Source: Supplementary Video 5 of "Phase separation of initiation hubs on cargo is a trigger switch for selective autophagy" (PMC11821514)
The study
The authors use budding yeast and human cells to ask how autophagy proteins are organised at the surface of cargo destined for selective autophagy. One yeast cargo is the Ape1 complex, bound by the receptor Atg19, which recruits the scaffold protein Atg11.

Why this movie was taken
It is one of twelve time-lapse examples sharing one caption. Living, growing yeast express GFP–Atg11 (green), BFP–Ape1 and extra untagged Ape1 induced with 50 µM copper sulfate, which enlarges the Ape1 particle. Magenta is not explained in the caption; it is most likely Vac8–mCherry, Vac8 being a protein of the vacuole membrane, as in the matching figure. No separate Ape1 colour is evident in the frames supplied. Single small panel, 80 by 80 pixels, without printed clock or scale bar. The methods give 20 s between frames for the kymograph time-lapses; whether this applies here is not stated. The file has 133 frames, about 38 distinct, so many are repeats.

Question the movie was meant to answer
How does the GFP–Atg11 signal at the Ape1 cargo behave over time, if it changes at all?

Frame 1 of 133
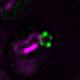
In growing yeast, the Cvt pathway delivers the aminopeptidase Ape1 to the vacuole. Precursor Ape1 assembles into a dense particle in the cytosol, the receptor Atg19 coats it, and Atg19 recruits Atg11. From other work, Atg11 then gathers the autophagy machinery, including Atg9 vesicles and Atg1 kinase, and Vac8 helps anchor the site to the vacuole, where a membrane forms around the cargo. Here copper-induced extra Ape1 makes the particle so large that the distribution of Atg11 over its surface can be resolved. The experiment asks whether GFP–Atg11 stays spread over that surface, stays in fixed patches, or reorganises.

At the start, Atg11 has already been recruited, but unevenly: it is concentrated in two bright clusters on roughly opposite sides of a dark core, with weaker spots and fainter signal between them tracing a ring. The core is presumably the Ape1 particle, which is not separately visible. The cargo lies against one end of the vacuole, whose membrane is outlined by what is probably Vac8–mCherry. The intense Vac8 bar nearby may be a nucleus–vacuole junction, where Vac8 is known to concentrate, though apposed vacuole membranes are another possibility. Neither bright Atg11 cluster sits at the vacuole-facing side, where only weaker signal is seen. One frame cannot show whether the clusters are mobile or stable.

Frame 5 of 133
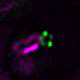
Atg11 keeps its two-cluster arrangement on the cargo, so the bright patches outlast at least this one step. The clusters stay on opposite sides of the dark core, and the one nearer the Vac8 bar now looks more compact and sits slightly farther from the vacuole. Meanwhile the weaker spot at the vacuole-facing side has faded into a dim arc, and the signal linking it to that cluster has thinned.

This would fit Atg11 moving along the receptor-coated surface into an existing patch, or exchanging with the cytosol. However, this is only one new time point and a shift of one or two original pixels, so noise, a slight tilt of the particle or a focus change could also explain it. Simple in-plane rotation fits less well, because the opposite cluster barely moved. The cargo remains against the vacuole end and the Vac8 bar is unchanged, so nothing suggests that its vacuole contact has altered.

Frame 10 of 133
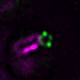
Atg11 still holds its two dominant clusters on opposite sides of the cargo, so this pattern has now lasted through a second change in the image. The cluster nearer the Vac8 bar has come back about one original pixel toward the vacuole, while the opposite one has hardly moved. Faint Atg11 signal again joins it to the rest of the ring, making the outline around the dark core look more continuous.

This partial reversal weakens my earlier suggestion that Atg11 was being drawn into that patch. A back-and-forth wobble of the patch, a small tilt of the particle or noise fits better. Persistent clusters on a dim ring would suit Atg11 held locally by interactions among scaffold and receptor molecules, with less Atg11 between them, but the frames cannot show whether molecules exchange within the clusters. The cargo stays beside the vacuole, where Atg11 and probable Vac8 signals meet, with no sign of uptake.

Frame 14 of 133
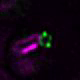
Atg11 keeps its two-cluster arrangement on the cargo through this third change in the image, so the clusters now look like lasting features of the surface rather than momentary fluctuations. Both stay within about one original pixel of where they were, on opposite sides of the dark core, with no steady drift toward each other or toward the vacuole.

The fainter Atg11 between them is what varies. The vacuole-facing arc is slightly stronger at its end near the Vac8 bar, while a small gap separates it from the neighbouring cluster and the signal on the far side is a little dimmer. This could reflect Atg11 exchanging or moving within a sparse population between stable clusters, but changes this weak are also within what noise or a slight tilt would give.

The probable Vac8 bar shifts by about a pixel while the cargo stays against the vacuole end, consistent with a maintained contact, though proximity alone does not prove tethering.

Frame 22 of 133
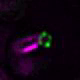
Atg11 is becoming unequally shared between its two clusters. The cluster far from the Vac8 bar weakens slightly in the first new image, then clearly in the second, where its peak has lost over a third of its brightness and looks broader. The cluster nearer the bar stays bright, so bleaching of the whole cargo is an unlikely cause. The fading patch has not travelled round the ring; it loses intensity almost in place. Atg11 could be leaving it for the cytosol or spreading along the receptor-coated surface, and the nearby vacuole-facing arc does look somewhat more continuous. Transfer to the brighter cluster is also possible, but that cluster gains only a little, less than one tenth, far short of what its partner loses. A tilt or focus change that affects one side of the particle remains an alternative.

This qualifies my earlier view of both clusters as lasting features: their positions persist, but their Atg11 content may not. The vacuole-facing arc still meets the probable Vac8 signal, and the cargo has not moved away from the vacuole.

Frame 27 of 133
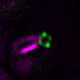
Atg11 is again shared more evenly between its two clusters. In the single new image of this interval, the cluster far from the Vac8 bar has regained a compact, bright peak in the same place, while the cluster nearer the bar is slightly dimmer. The earlier weakening was therefore not the start of a lasting loss from that patch, and I should not have read it as one cluster becoming dominant.

A site that dims and refills in place could hold Atg11 that exchanges with the cytosol or the surrounding surface while local scaffold–receptor contacts keep the patch where it is. The opposite changes could also mean transfer between clusters, but no moving Atg11 connects them, and a slight rock or focus shift of the particle would produce the same seesaw.

At the vacuole-facing side, the weak Atg11 spots now form a smoother arc alongside probable Vac8 membrane. The contact persists although the Vac8 bar has shifted slightly, with no sign of uptake.

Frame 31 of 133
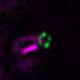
Atg11 is unevenly shared again: in the one new image, the cluster far from the Vac8 bar is dimmer and more diffuse, while the cluster nearer the bar is compact and now the stronger of the two. This repeats the earlier imbalance after a brief recovery, so Atg11 content appears to fluctuate around two persistent sites rather than trend toward one.

Between them, Atg11 on the side away from the vacuole gathers into a more distinct spot. The vacuole-facing arc runs more smoothly into the weakened cluster, but a gap now parts it from the brighter one. Atg11 spreading out of the weakened patch into its neighbouring surface could explain this, as could exchange with the cytosol. A slight tilt or focus change could also do so, and no patch can be followed moving between sites.

The arc still abuts the probable Vac8 membrane, so the cargo remains beside the vacuole without visible uptake.

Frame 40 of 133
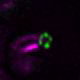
The cargo begins to turn against the vacuole, carrying its Atg11 clusters with it. In the second new image the line joining the two main clusters has swung by roughly 10 degrees: relative to the centre of the ring, the far cluster moves away from the vacuole while the one nearer the Vac8 bar moves toward it. The near-bar cluster looks stationary only because the whole cargo also shifts slightly away from the vacuole. The Vac8 bar tilts only a few degrees the same way, so turning of the whole cell explains only part of this. The particle may be rolling against the vacuole, although patches drifting together along a mobile receptor layer would look the same.

Atg11 content changes as well. The near-bar cluster stays compact and brightest, while the far cluster first broadens and merges with the vacuole-facing arc, then separates from it. A distinct spot emerges at the arc's end nearest the bar, still separated by a gap from the bright cluster; a turn does not explain a new spot there. Total Atg11 signal rises by about 7% in the last image, so better focus may add to the fuller look of the ring. The imbalance between clusters has lasted through both new images, so it is less fleeting than my "fluctuating" description implied. The cargo remains against the vacuole without visible uptake.

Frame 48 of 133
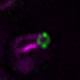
Atg11's balance between its two clusters reverses while the cargo keeps turning. The cluster nearer the Vac8 bar first dims and broadens, then weakens further, while the far cluster becomes compact and slightly the brighter of the two. The imbalance I described as less fleeting therefore did not last. The far cluster mostly tightens, with little change in its total share, whereas the near-bar cluster really loses Atg11 and the outer side of the ring gains some. That fits loss from one patch to neighbouring receptor-coated surface or exchange with the cytosol, and argues against bleaching or uniform focus loss alone. Tilt could still mimic it, and no patch is seen crossing between sites. The gap beside the weakened cluster has partly filled with faint Atg11, making the ring more continuous.

The line joining the main clusters swings about 10 degrees further in the same sense as before, mostly in the first new image, and the weaker vacuole-facing and outer patches follow. The Vac8 bar tilts slightly the opposite way, so the cargo is turning relative to the vacuole rather than with it. The whole cargo also moves toward the vacuole by roughly a fifth of its ring's diameter, so its Atg11 arc lies closer against the probable Vac8 membrane. A particle that can roll and shift while staying in contact suggests a compliant attachment, but the cargo remains outside.

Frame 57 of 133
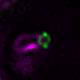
Atg11 keeps its two-site layout, and this time the balance between the sites holds: the far cluster stays compact and brightest, while the cluster nearer the Vac8 bar remains weaker and ends slightly drawn out toward the vacuole-facing side. The seesaw seen earlier therefore pauses here rather than reversing again.

The clearer change is in the sparse Atg11 between them. The distinct spot on the vacuole-facing arc fades progressively, leaving a thin, even arc, and the outer side of the ring dims slightly as well. Atg11 in that spot may have spread along the receptor-coated surface or dissociated, though a slight tilt could give the same picture.

The cargo drifts part of the way back from the vacuole and its clusters swing back by about 5 degrees, so neither its closer approach nor its turn was a step toward uptake. The probable Vac8 signal becomes strongest at the bar's cargo-side end, the bar looks shorter and the vacuole outline rounder, suggesting vacuole reshaping or a focus change; the cargo remains beside it.

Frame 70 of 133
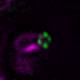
Atg11 is becoming organised into more patches around the cargo: the two main clusters persist, now nearly equal, and the vacuole-facing spot becomes a third patch almost as bright at its peak, with a weaker fourth spot on the outer side. The vacuole-facing spot first reappears at the arc's end nearest the Vac8 bar, then smooths back into the arc, then returns more strongly. Its fading in my last note was therefore not a lasting loss. Probable Vac8 signal overlaps this spot and may add to its apparent brightness.

The cluster nearer the Vac8 bar is drawn out and dim at first, then regains a compact peak as the far cluster dims. Repeated gain and loss at roughly fixed places would fit Atg11 condensing locally from a sparse, exchanging population on the receptor-coated surface. Rigid rotation fits poorly here because the main clusters hardly move, but focus or noise could still cause the flicker.

The probable Vac8 bar changes shape and ends dimmer, while the cargo stays beside the vacuole without visible uptake.

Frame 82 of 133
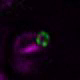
Atg11 is spreading into a more even ring, and the two-site layout breaks down. The far cluster dims first and then stays a broad, modest patch, while the cluster nearer the Vac8 bar remains compact and brightest. The vacuole-facing spot smooths into a long arc, then brightens again at its end near the bar, still separated by a gap from that cluster; by the last image it has overtaken the far cluster as the second-brightest patch. The outer spot strengthens and merges partly with signal toward the far cluster before fading.

Atg11 leaving the far patch for neighbouring receptor-coated surface would explain this, as would exchange with the cytosol. My description of two enduring sites now fits only the cluster near the bar well. Total Atg11 signal on the cargo has by now fallen by about a quarter since the start, in a fairly steady way that bleaching could produce. Bleaching alone should dim all patches alike, so it does not explain the selective loss from the far cluster or the outer and vacuole-facing sites holding their brightness.

The whole cargo shifts slightly, partly toward the vacuole, but remains outside it.

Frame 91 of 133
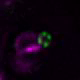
Atg11 resolves from a fairly continuous ring into four patches of nearly equal peak strength. The far cluster first stays broad and linked to Atg11 on the outer side, while the cluster nearer the Vac8 bar remains compact and brightest. In the next new image, the far signal tightens into a spot, a separate outer patch stands out and the vacuole-facing arc becomes an elongated patch. The near-bar cluster dims and draws out, so even the site I called enduring varies.

Sparse Atg11 on the receptor-coated surface could be condensing again through local scaffold–receptor contacts, perhaps while the near-bar patch loses molecules, though no transfer is seen. The outer patch is now brighter than it was at the start although total Atg11 signal is about a quarter lower. Bleaching can account for the overall fading but not for this evening-out between sites. The probable Vac8 bar also sharpens and brightens, so better focus or image encoding may exaggerate the patchiness.

The vacuole, slender at the start, is now clearly rounder. The ring and the bar's cargo-side end shift together slightly, leaving the cargo beside the vacuole.

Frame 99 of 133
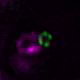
Atg11 keeps the four-patch arrangement through both new images, so this is more than a one-image flicker, and the vacuole-facing patch now carries the highest peak, narrowly at first and more clearly in the second image. In the first image the vacuole-facing arc concentrates at its end near the Vac8 bar, the near-bar and far clusters are compact, and the outer patch is weaker. In the second, the arc evens out into an elongated patch, the far cluster broadens and dims, the outer patch sharpens, and the ring between the outer and near-bar patches thins. Overlapping probable Vac8 signal may exaggerate the vacuole-facing patch, but it has gone from a weak arc to a strong site.

Patches that change in strength but hold their places relative to one another would suit local scaffold–receptor contacts fed by a mobile Atg11 pool. More Atg11 beside the vacuole would also fit capture by Vac8, which is known to recruit the cargo complex through Atg11 (PMC8664900), but the movie does not test this. No patch is seen travelling, and a slight tilt could mimic the changes.

The ring ends slightly farther from the vacuole. The probable Vac8 bar becomes shorter and thicker, and the vacuole outline looks smaller, suggesting reshaping or a focus change. The arc still lies beside probable Vac8 membrane, without visible uptake.

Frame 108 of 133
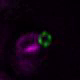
Atg11 keeps its four patches, and the vacuole-facing one becomes clearly the strongest. In the first new image the far cluster tightens into a compact spot, the outer patch changes little and the near-bar cluster draws out slightly. In the last image the far cluster dims and the outer patch lengthens, while the vacuole-facing arc concentrates again toward its end near the Vac8 bar, ending with a higher peak than any other site. Faint Atg11 fills the gap that had opened between the outer and near-bar patches; the other gaps stay much as they were, so this is local filling rather than a return to an even coat.

Changes that differ from gap to gap and patch to patch would suit local gathering and dispersal of Atg11 on the receptor-coated surface. Exchange with the cytosol could contribute, and a focus change or image encoding could alter single patches. Overlapping probable Vac8 may add a little to the vacuole-facing peak.

The probable Vac8 bar lengthens slightly, but the vacuole stays rounder than at the start, so its overall change of shape is lasting even though details vary. The cargo ends slightly nearer the vacuole, still without visible uptake.

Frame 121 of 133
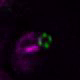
The vacuole-facing Atg11 patch loses its lead, and the cluster nearer the Vac8 bar regains its place as a strong, compact site. In the first new image the whole ring dims by about a tenth, with the near-bar cluster broad and the vacuole-facing patch still strongest. In the second, the vacuole-facing arc weakens while the near-bar cluster tightens and becomes the brightest. In the last image the near-bar cluster stays compact, the far cluster is also a distinct spot, the arc partly recovers, and dark gaps open on both sides of it, leaving four well-separated patches. The patches hold roughly their earlier relative places. This would suit preferred sites on the receptor-coated surface where scaffold–receptor contacts repeatedly collect mobile Atg11, though no transfer between patches is seen. The probable Vac8 bar sharpens in the last image, so better focus or image encoding may deepen the gaps, but the near-bar cluster had begun tightening earlier.

The vacuole-facing patch shows mixed Atg11 and probable Vac8 signal, consistent with close contact, although blur could produce that overlap. The cargo shifts only slightly and remains outside the vacuole.

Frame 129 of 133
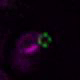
The cargo turns again beside the vacuole, carrying its four Atg11 patches with it. The line joining the main clusters swings by about 14 degrees: the near-bar cluster moves toward the vacuole, the far cluster away from it, and the outer patch follows the same turn. The probable Vac8 bar tilts the opposite way, so the cargo is turning relative to the vacuole rather than with the whole cell, as it did once before. Rolling of the particle, or patches moving together on a mobile receptor layer, would both fit.

Atg11 also spreads a little between patches. The near-bar cluster broadens as faint Atg11 fills the gap between it and the vacuole-facing arc, and signal partly bridges the arc to the far cluster. The gap between the near-bar and outer patches deepens instead, so the cargo keeps four modest but distinct peaks on a thin, incomplete coat. A turn explains the displacement but not the filled gaps. Probable Vac8 also dims and blurs, so defocus or image encoding may contribute.

The bar's emphasis shifts toward its cargo-side end. The cargo remains beside the vacuole without visible uptake.

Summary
In yeast, the receptor Atg19 coats the Ape1 particle and recruits Atg11, which, from other work, tethers Atg9 vesicles (PMC6687201) and lets Vac8 draw the cargo to the vacuole (PMC8664900). Here Atg11 is already on the enlarged cargo at frame 1, mostly in two clusters on opposite sides of a dark core, presumably Ape1, with weaker spots between them. The clusters gain and lose Atg11 unequally: the far one weakens by frame 22, and the balance has reversed by frame 48. Between frames 31 and 48 the cargo also turns by about 20 degrees relative to the vacuole, carrying the patches with it, and it turns again after frame 121. By about frame 74 the ring is much more even, and by 91 four patches are nearly equal. The vacuole-facing patch is the strongest or close to it from about 95 to 112, then falls back, leaving four modest peaks at 129. Total Atg11 signal falls steadily by almost 40%, probably largely through bleaching. The cargo stays beside the vacuole, outlined by probable Vac8, without visible uptake. The file holds 31 distinct images; if they are 20 s apart, which is not stated, this spans roughly 10 minutes.

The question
GFP–Atg11 remains on the cargo throughout, but its distribution changes: two dominant clusters (frame 1) become unequal (22, 48), then give way to four more even patches (91) that persist with varying strength to the end (129). The far cluster loses more than half its peak brightness, whereas the outer spot ends about as bright as it began, so uniform bleaching does not explain the evening-out. Patches mostly brighten and fade near fixed places relative to one another, and otherwise turn together. The movie therefore answers partly: Atg11 is persistent, uneven and changing, without lasting merger into one site. It cannot show whether molecules move along the surface or exchange with the cytosol, and tilt, focus or image encoding may account for the smaller fluctuations.

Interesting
First, Atg11 patches re-form at similar relative places and turn together, perhaps because Atg19 clusters or bound partners, such as Atg9 vesicles, mark preferred sites. Confidence is low to moderate, since only about four patches are resolved. Three-dimensional imaging of Atg11 with Atg19 or Atg9, plus bleaching single patches, would test this.

Second, the vacuole-facing Atg11 starts weak and, for a time, rivals or exceeds the flanking clusters (frames 95–112). Vac8 might hold Atg11 at the contact, or a turn might bring a patch there. Confidence is moderate for the pattern, because Vac8 signal overlaps this site, and low for its cause. Comparing many cargoes, with and without Vac8, would help.

Third, the cargo turns and the vacuole changes from slender to rounder while the two stay close (frames 1, 48, 91, 129), suggesting that contact tolerates rolling and vacuole remodelling. Confidence is moderate for the turn and low for the contact, because proximity does not prove tethering. A marker fixed inside the particle, a nucleus–vacuole junction marker and a separate vacuole membrane marker, imaged in volumes, would test it.

